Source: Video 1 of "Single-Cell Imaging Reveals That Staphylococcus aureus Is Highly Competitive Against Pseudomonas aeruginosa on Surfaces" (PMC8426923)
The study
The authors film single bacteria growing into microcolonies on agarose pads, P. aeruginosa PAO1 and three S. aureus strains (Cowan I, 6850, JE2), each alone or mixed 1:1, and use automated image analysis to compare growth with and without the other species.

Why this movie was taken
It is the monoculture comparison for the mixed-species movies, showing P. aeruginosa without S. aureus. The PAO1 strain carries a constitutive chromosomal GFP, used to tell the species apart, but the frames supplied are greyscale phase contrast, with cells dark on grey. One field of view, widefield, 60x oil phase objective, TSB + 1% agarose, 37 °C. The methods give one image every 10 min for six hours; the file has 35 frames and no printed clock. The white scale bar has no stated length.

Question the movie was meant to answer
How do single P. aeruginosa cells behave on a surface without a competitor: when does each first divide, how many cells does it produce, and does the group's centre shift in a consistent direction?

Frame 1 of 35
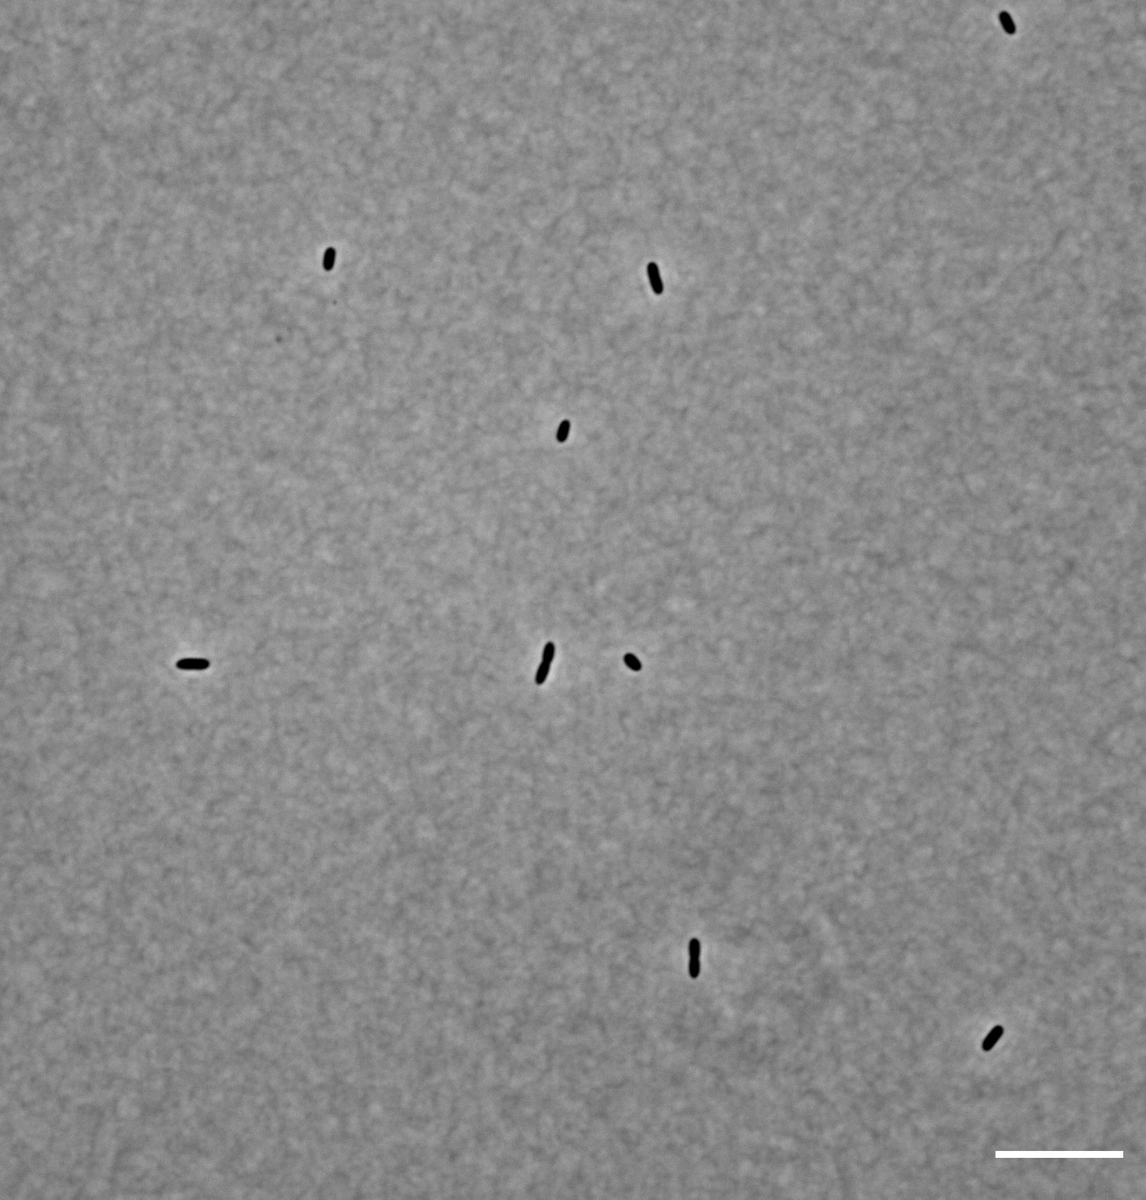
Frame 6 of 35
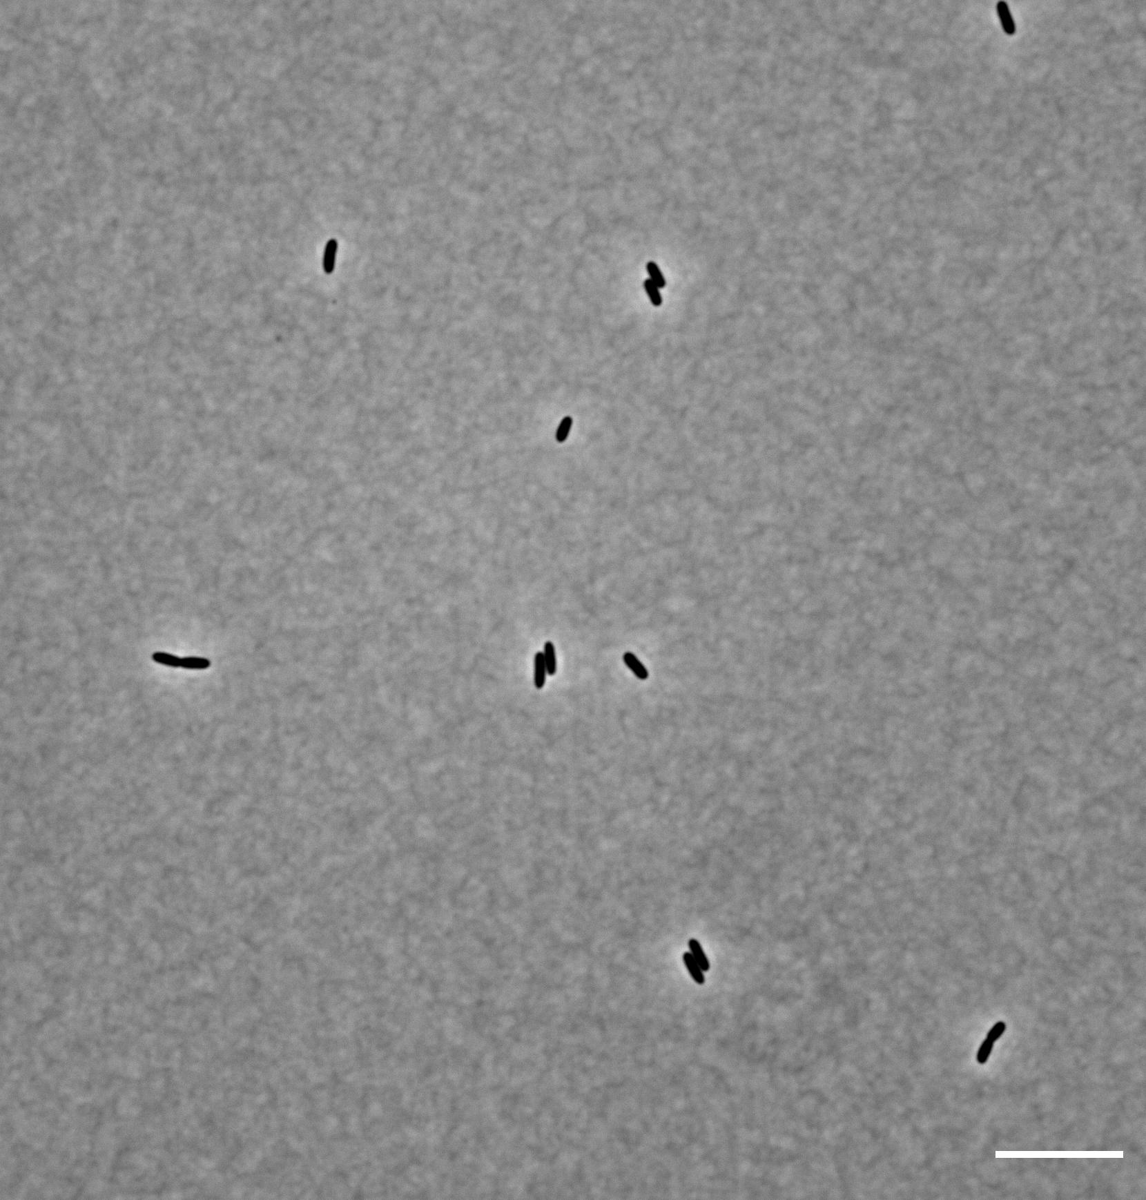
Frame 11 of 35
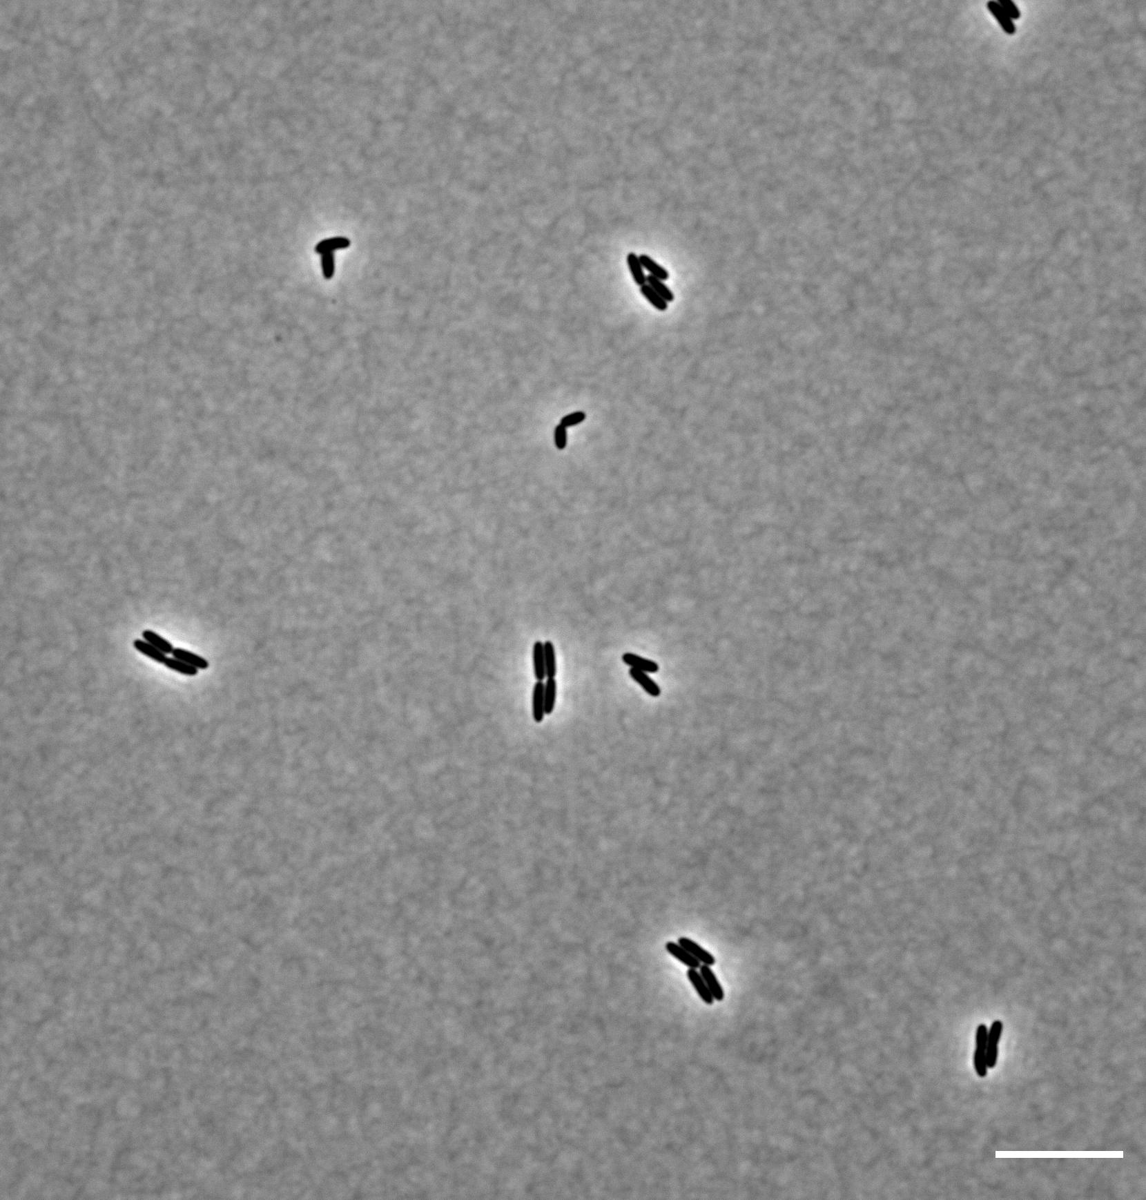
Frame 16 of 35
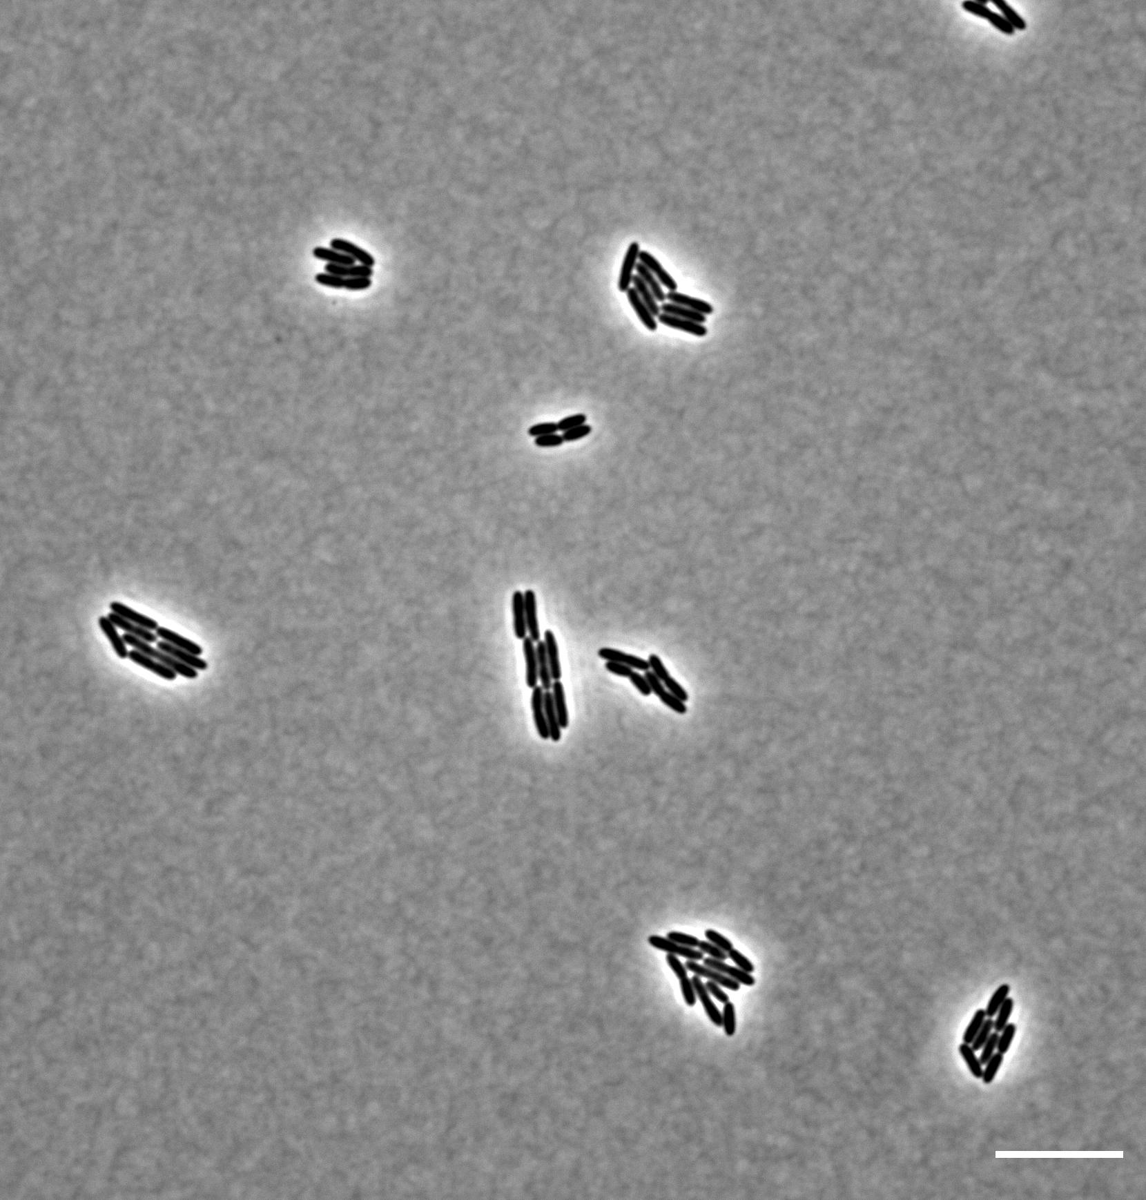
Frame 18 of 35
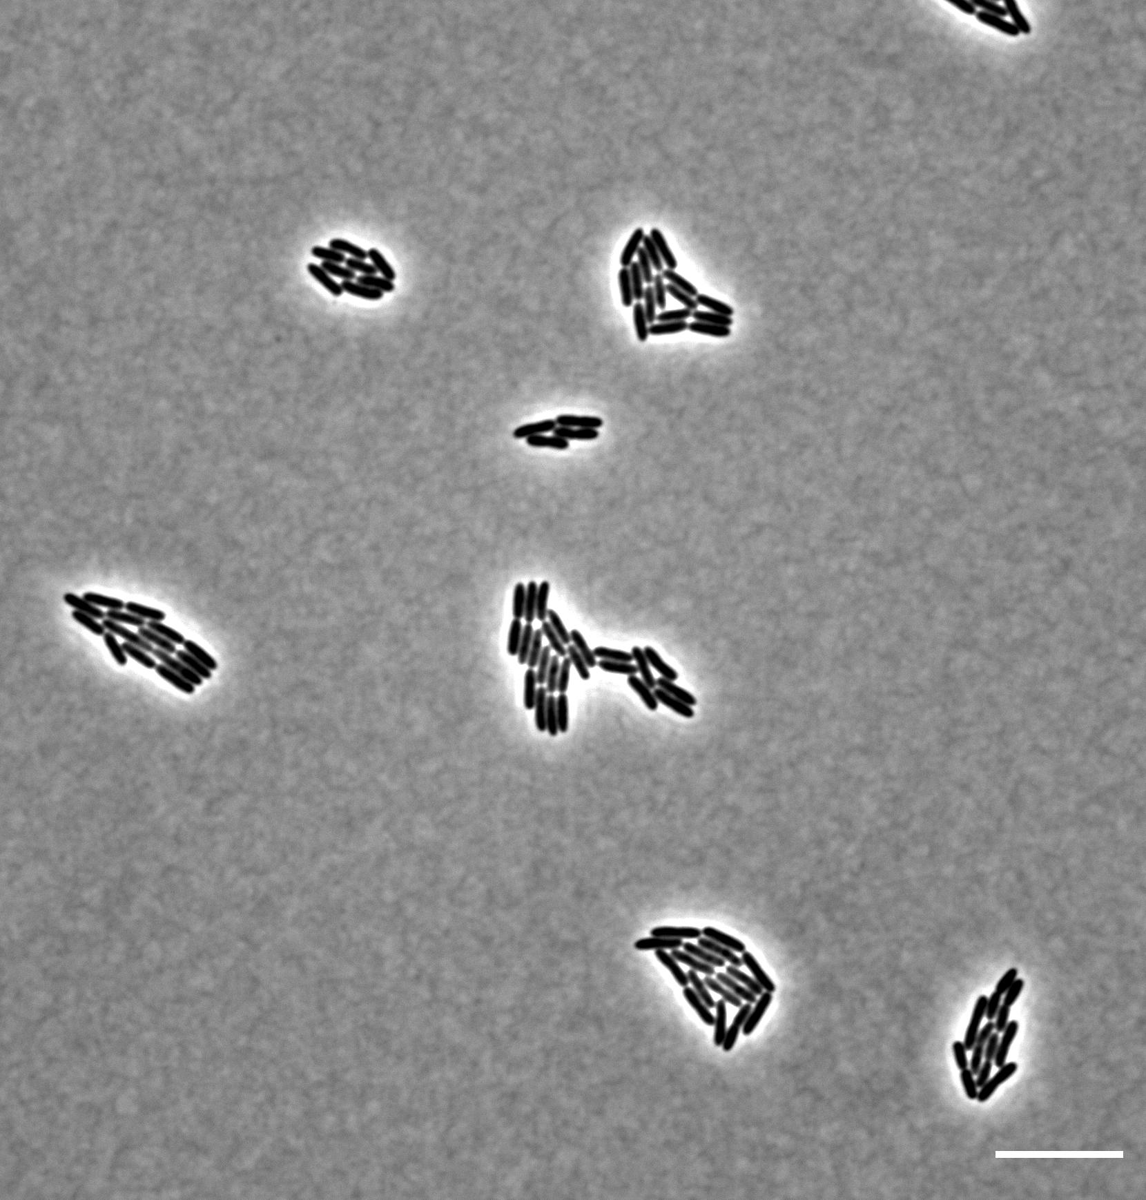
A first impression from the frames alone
One end of a lineage stays pinned for about 150 min while the other end does all the extending. Seen: from the single founder through about three division rounds (frames 1-16), the inward-facing end stays almost exactly in place while the outer end advances by more than two initial cell lengths. From about frame 17-18 the inward end starts to advance too and the clone extends both ways. This steadily shifts the clone's centre without crawling. Inference: an old pole or its descendant is anchored by an adhesin, Psl-like polysaccharide or pili, and growth force or clone size later breaks the anchor. It would look like directional migration to a centroid tracker.

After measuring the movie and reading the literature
One colony end stays anchored during early growth
In 3 of 29 growing bacterial founders, including this one, a single tip stayed fixed for about two hours while the lengthening showed at the other end, which fits the published finding that these rods stick more strongly at one pole.

What cannot be tested here comes first: pole age of the founder, the adhesive molecule, and whether load causes release. 

A growing rod on a uniform surface should advance equally at both ends. The leftmost P. aeruginosa founder does not. Its right pole stays within 1.1 px (0.09 µm) for frames 1-13 and 3 px to frame 17, while the other side of the clone advances 74 px by frame 13 and 86 px by frame 16, more than two founder lengths. At frame 18 the tip slips, and the clone then extends both ways. The first reader's observation is confirmed, except that the outward advance is interrupted at folds and the tip's identity is uncertain at frames 16-17. Background patches rule out drift, and a non-growing rod shows the tracker stays still when it should. 

Counting every P. aeruginosa founder I could list changes the emphasis. Sustained pinning is rare: 3 of 29 growing founders held a pole to frame 12, after setting aside one edge clone. Strong first-cycle one-endedness (|A| at least 0.37 of a maximum 0.5) occurs in 7 of 29, in movies 1-3 but in none of 7 founders in movie 4. This clone is the extreme of a broad distribution, not a typical founder. 

Diffuse random friction is a poor explanation: a simplified null yields |A| of 0.44 or more in under 1% of rods even with extreme patchiness, against 5 of 29 seen. A concentrated snag at one tip would look the same as an adhesive pole. Polar adhesion is preferred (about 80%) because it is already demonstrated in this species. Duvernoy and colleagues (PMC5856753) measured the same asymmetry in E. coli and P. aeruginosa, reduced it with adhesion mutants including cupA1, placed it at the old pole by ablation in E. coli, and showed polar bonds breaking as neighbours push. 

The source paper reports directionality only for colony centres; the text passages, Figures 1-4 and the supplement text describe no fixed pole. 

The possible residue was methodological: anchoring could pass for directional movement. In this clone De/Da is 0.91 over frames 1-16. Across 29 founders the link between |A| and De/Da is weak and not significant (rho 0.35, p = 0.066), and founder asymmetry does not differ between alone and mixed fields (p = 0.20). An earlier hint of a difference came partly from S. aureus objects misread as rods and is withdrawn. The finding is a clear example of a known behaviour, scored low.

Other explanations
1. Local non-adhesin snag or strongly concentrated friction (pad defect, debris, dried residue at one spot), about 15%: equivalent in the pixels to polar adhesion; the null rejects only diffuse random friction. 
2. Drift artefact, under 2%: patches agree, other founders in the same frames are fixed at differently oriented ends. 
3. Exchange of cells at the fixed end, about 3% for frames 1-13, more possible at frames 16-17. 
4. Unipolar wall growth, about 1%: symmetric insertion is the literature position cited in PMC5856753, and many founders here extend at both ends. 
5. Crawling that cancels growth, about 2%: would need matching speeds for 12 frames.

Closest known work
PMC5856753 (Duvernoy 2018, opened). Same: isolated E. coli and P. aeruginosa rods elongate with a displaced centre of mass because adhesion is polar; |A| from 0 to 0.5; asymmetry falls in adhesion mutants including P. aeruginosa cupA1; ablation in E. coli places it at the old pole; polar adhesion drives the daughter fold; polar bonds break as neighbours push. Differs: strain PA14 not PAO1; population averages and force foci, not one founder pole holding through about three divisions. Left as new: only the example in PAO1 and its effect on one clone's De/Da. 
Openings only, not opened: PMC4208374 (E. coli planar-to-bulk mechanics), PMC11445780 (P. aeruginosa with six pathogens on agarose pads), PMC9075953 (PslG and Psl); none states pole anchoring in the opening.

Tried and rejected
Correction: the automatic list in a check wrongly included S. aureus objects in movie 3 (rows 399, 666 and 680; the first is a mixed cluster). The first draft's means, counts and p = 0.06 used them; they are withdrawn. Without them the same data give 0.36 (n=8) against 0.24 (n=10), p = 0.13, and the fuller founder list gives p = 0.20. 
Whole-clone axis ends after folding mix tips and clones; used only early and to reject the edge clone. Swing angle at frame 8 could not be segmented. The |A| versus De/Da test missed significance. The friction null is a one-rod sketch, not a colony simulation, so the first reader's full simulation test remains undone.

